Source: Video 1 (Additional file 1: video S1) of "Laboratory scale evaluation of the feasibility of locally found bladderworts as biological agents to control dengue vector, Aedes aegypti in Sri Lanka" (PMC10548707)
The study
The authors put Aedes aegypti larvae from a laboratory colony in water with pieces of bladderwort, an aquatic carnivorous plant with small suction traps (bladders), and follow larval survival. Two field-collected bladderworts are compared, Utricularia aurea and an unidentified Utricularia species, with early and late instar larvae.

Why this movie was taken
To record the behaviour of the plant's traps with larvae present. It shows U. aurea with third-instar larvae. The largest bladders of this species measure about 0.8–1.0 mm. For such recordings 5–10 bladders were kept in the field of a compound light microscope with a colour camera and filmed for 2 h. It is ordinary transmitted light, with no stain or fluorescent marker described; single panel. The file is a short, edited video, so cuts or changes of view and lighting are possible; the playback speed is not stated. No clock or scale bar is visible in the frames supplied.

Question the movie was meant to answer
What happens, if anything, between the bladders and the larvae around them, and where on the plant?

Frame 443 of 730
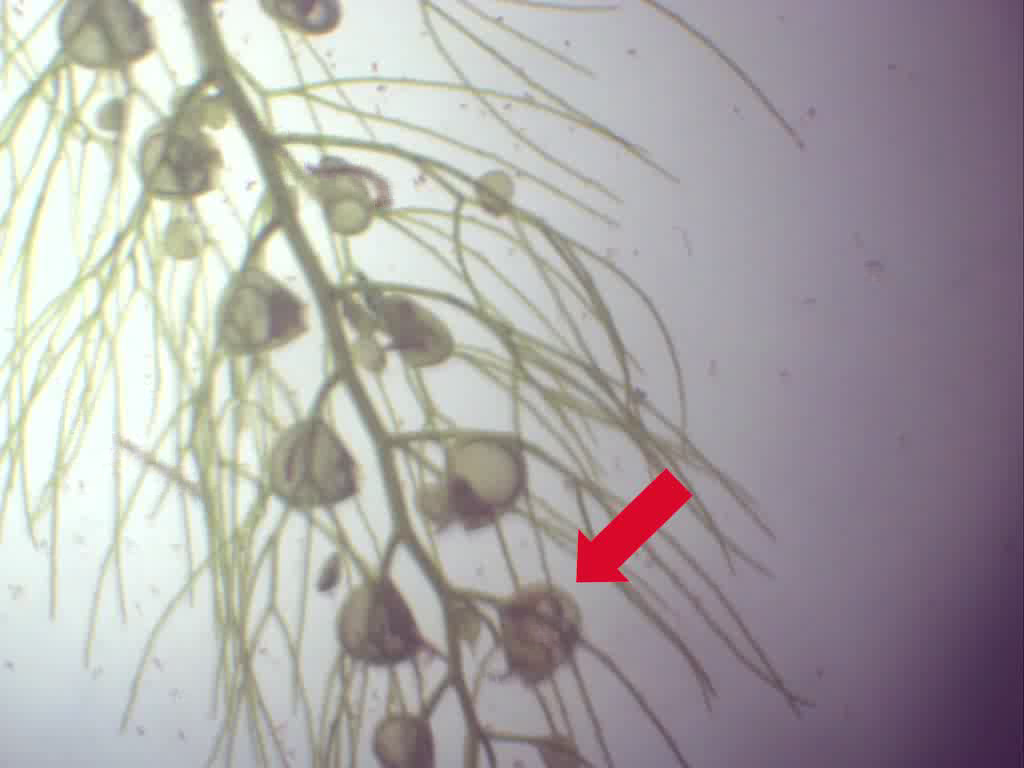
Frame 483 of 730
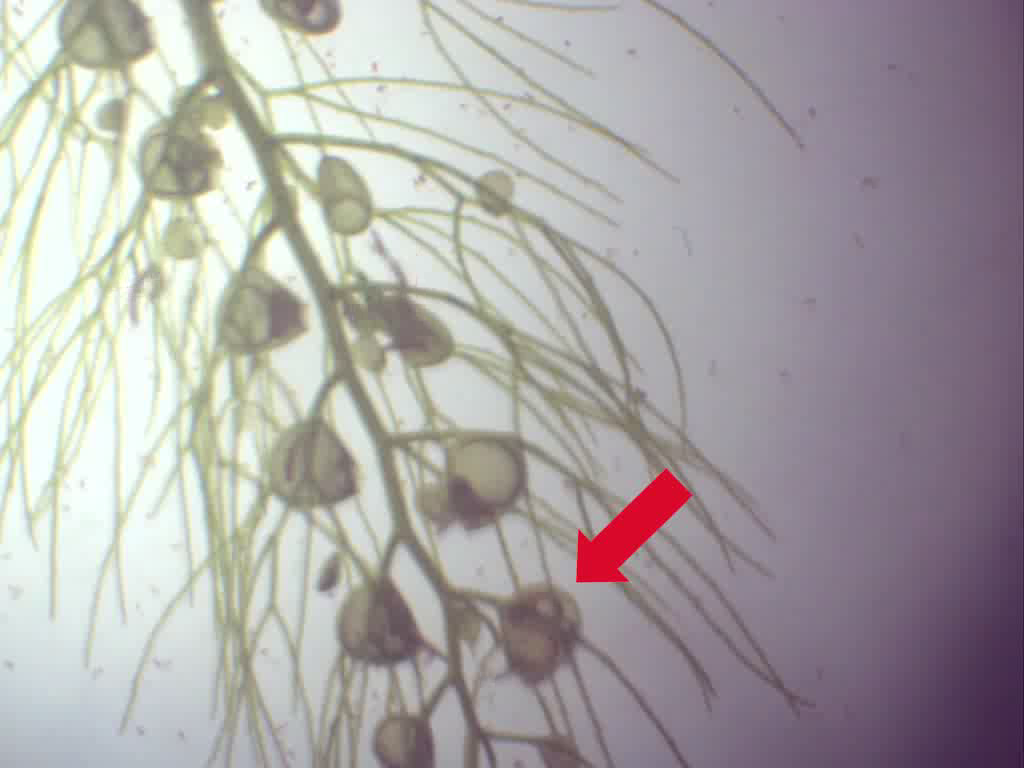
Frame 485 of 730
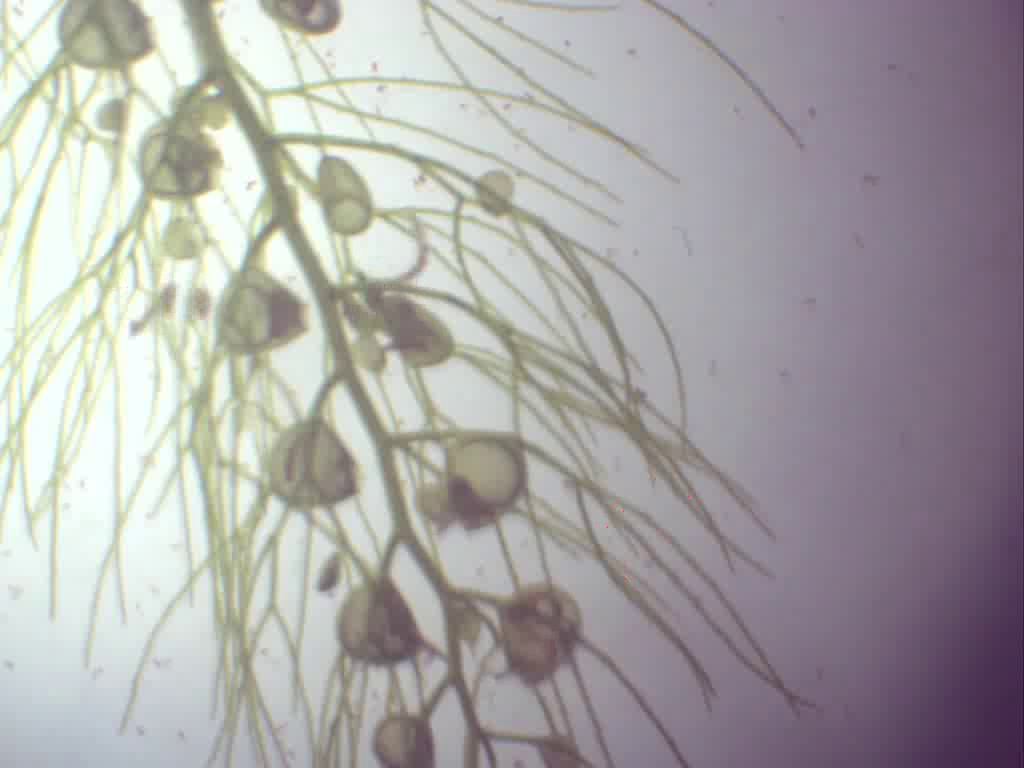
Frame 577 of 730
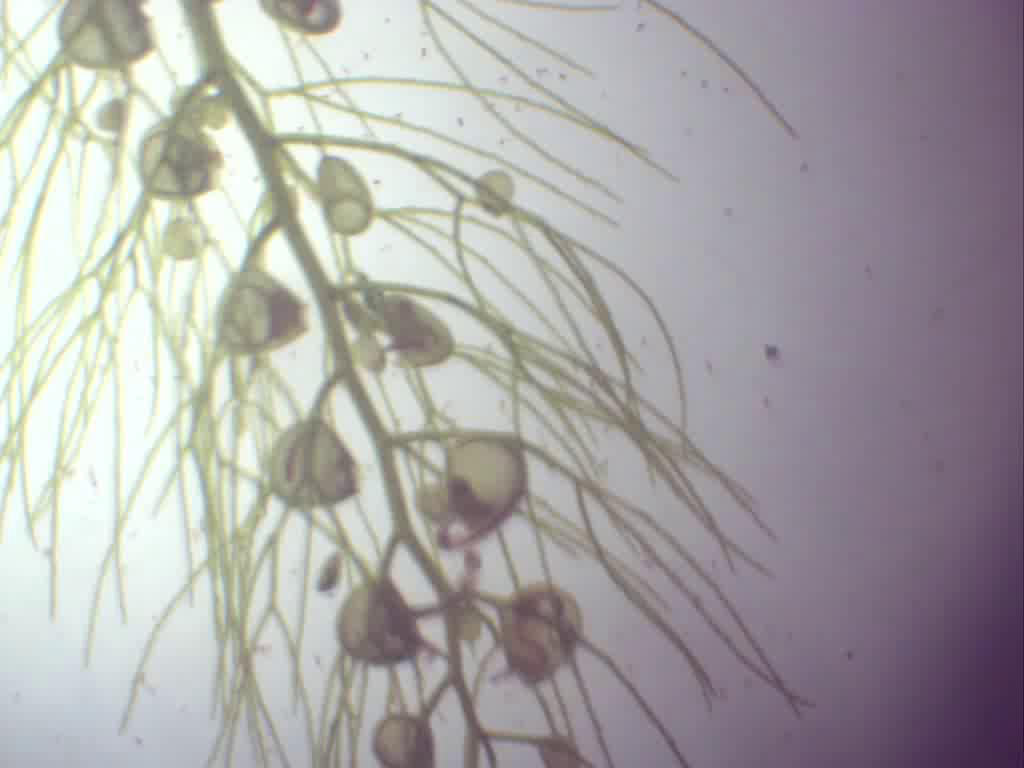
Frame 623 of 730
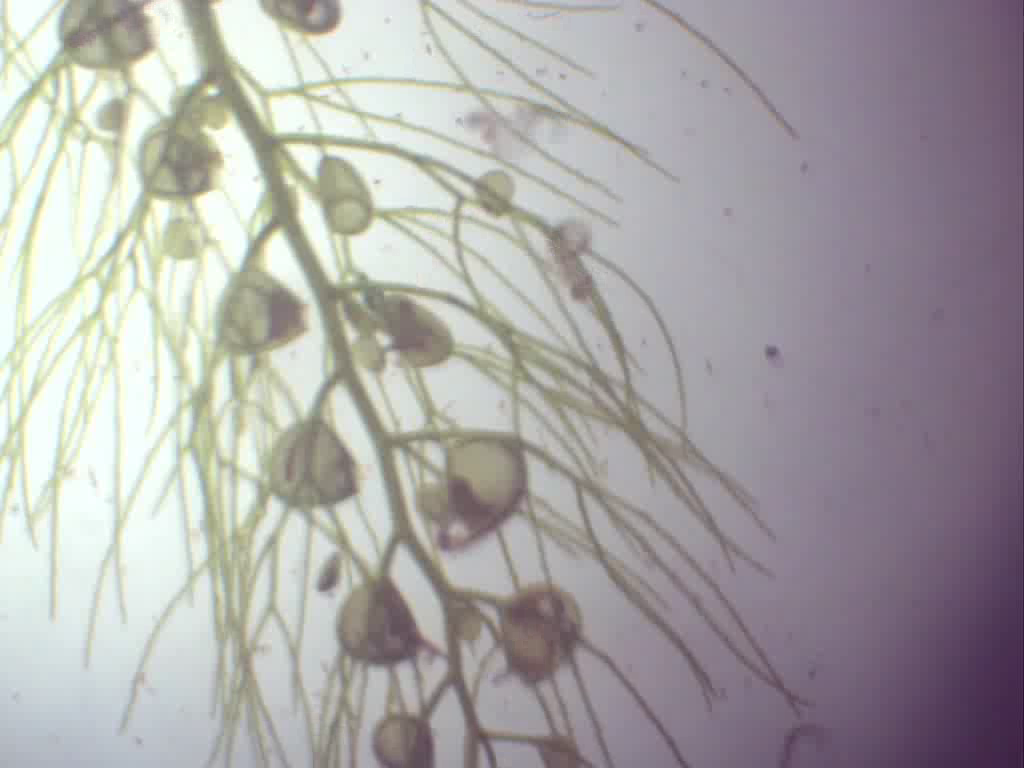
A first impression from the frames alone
Prey appears to keep moving inside the trap long after it is swallowed. Seen: after the larva outside is lost between 425 and 427, dark folded bands appear in the trap. They open, close and regroup around a paler centre until the end (compare 443, 485, 541, 623, 729) while the trap outline stays fixed. The first marked trap's mass is static over the same frames, which argues against a lighting or focus cause. Known: published captures in another bladderwort describe small crustaceans lying motionless after suction, with death attributed to lack of oxygen. Inference: a mosquito larva may survive suction and confinement for a while and flex in the lumen. If so, swallowing and killing are separate steps, and survival counts based on larvae lost from the water would record capture time, not death.

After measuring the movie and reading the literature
One swallowed mosquito larva keeps flexing in its trap
In one of the four bladderwort captures seen in this film, dark bands inside the trap went on changing shape in bouts after a mosquito larva was sucked in, so that larva was probably not killed at once, though the edited film cannot show how long it lived.

What cannot be tested comes first. The film is edited, its playback rate is unknown, and there is no second movie. It cannot give a survival time, show death, measure oxygen, or separate the new larva from older trap contents.

What is seen is one animal. A larva rests at the mouth of the second marked trap until frame 425; at 427 it has gone and new dark bands fill the trap. Other larvae swim smoothly through that step, so it is a capture and not an edit. The lumen then changes in 69 of 125 two-frame steps, against 2 of 48 before, and in 65 of 102 when nothing else is nearby. Neighbouring traps do not follow it. The bands return to two shapes, with six clean switches, and bouts recur late, at 609-629 and 675-729. A living larva flexing inside is the best reading; that the bands are its body is inference.

Some measurements go the other way. The trap's measured right edge varies slightly more after capture, although it does not follow the lumen changes. The nub at the mouth does not move more than before, so it does not show a living tail. The trap held static material earlier. An unmarked cut at 495/497 makes the trap's largest later jump worthless.

It is not a rule. Of four captures, only this one shows sustained movement inside the lumen. The first marked trap shows 3 of 25 active steps after suction. The third shows 8 of 25, mostly around the time another larva passes. The pale bladder's larva is different: its lumen is mostly quiet, but the body part left outside makes small movements in 73 of 77 steps. So two of four captured larvae show persistent movement, in different places.

The paper attributes death to suffocation and scores larvae wholly or partially inside bladders as predation. Both its figures are daily mortality bars. That capture and death are separate steps is supported for these animals. That survival counts are distorted is not: a delay within a 2 h recording would hardly alter 24 h counts, which is inference.

The nearest paper found crustaceans motionless or weakly twitching, and notes that other animals are reportedly agile after capture. Work with the same mosquito describes siphon-held larvae asphyxiating. What remains new is one filmed mosquito larva moving in bouts inside a U. aurea trap, of modest interest.

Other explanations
1. Codec, focus or lighting change: under 2%. Neighbours 0-9%, T2 55%, key frames excluded.
2. Larva or leaf passing behind or in front: about 3%. 65/102 steps active with nothing in the ring.
3. Trap wall movement or resetting: about 5%. For: the right edge varies 584-591 after capture, against 587 before. Against: its changes do not follow the lumen (0.00), and the top edge's only weakly (0.30), left 0.14, bottom 0.11; lumen shapes return 6 times.
4. Shaking or sloshing of a dead larva: about 3%. Adjacent leaf segments moved 0.14 px or less.
5. Earlier prey moving, not the new larva: about 5%. Earlier contents were static before 425 (2/48), but the bodies cannot be separated.
6. A response to the neighbour's capture at 497: rejected; that frame is a cut.

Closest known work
Nearest: PMC5431978 (opened). U. australis with Ceriodaphnia: animals motionless after capture, some only weakly twitching for short periods; one freed animal swam; it adds that other animals are reportedly still agile after capture, citing Skutch 1928 (not opened). Same: prey may survive suction. Left as new: a filmed mosquito larva in U. aurea moving in bouts in the lumen, one case.
PMC7175535 (opened): U. macrorhiza with Ae. aegypti; third instars held by the siphon, resulting in asphyxiation; capture videos not available here, so movement may be visible in them. Close to the pale bladder's partly held larva.
PMC4717191 and PMC8707321, opened: reviews; prey suffocates; some organisms live in anoxic traps.
PMC10889830 (opened): submerged Ae. aegypti fourth instars reach 50% mortality after 10 days at 25 C.
PMC9590445 (opened): trap respiration only.

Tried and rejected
Splice scan: one unmarked cut at 495/497 in the second field; none stands out in the first field (highest 16 at frame 59; frame 245 scores 3). Sub-pixel shift of rim and whole trap: unreliable, driven by lumen contents. Nub movement as evidence for the larva's end: negative. My first claim that the pale bladder's larva barely moves was wrong for its outside part. Instar check: a swimming larva spans about 145-160 px after blur against a trap about 95 px wide, small for a third instar if traps are 0.8-1.0 mm, but automatic lengths were contaminated by the red arrow and there is no scale bar. Survival time: not possible. Searches found no indexed report of mosquito larvae moving in a trap lumen.

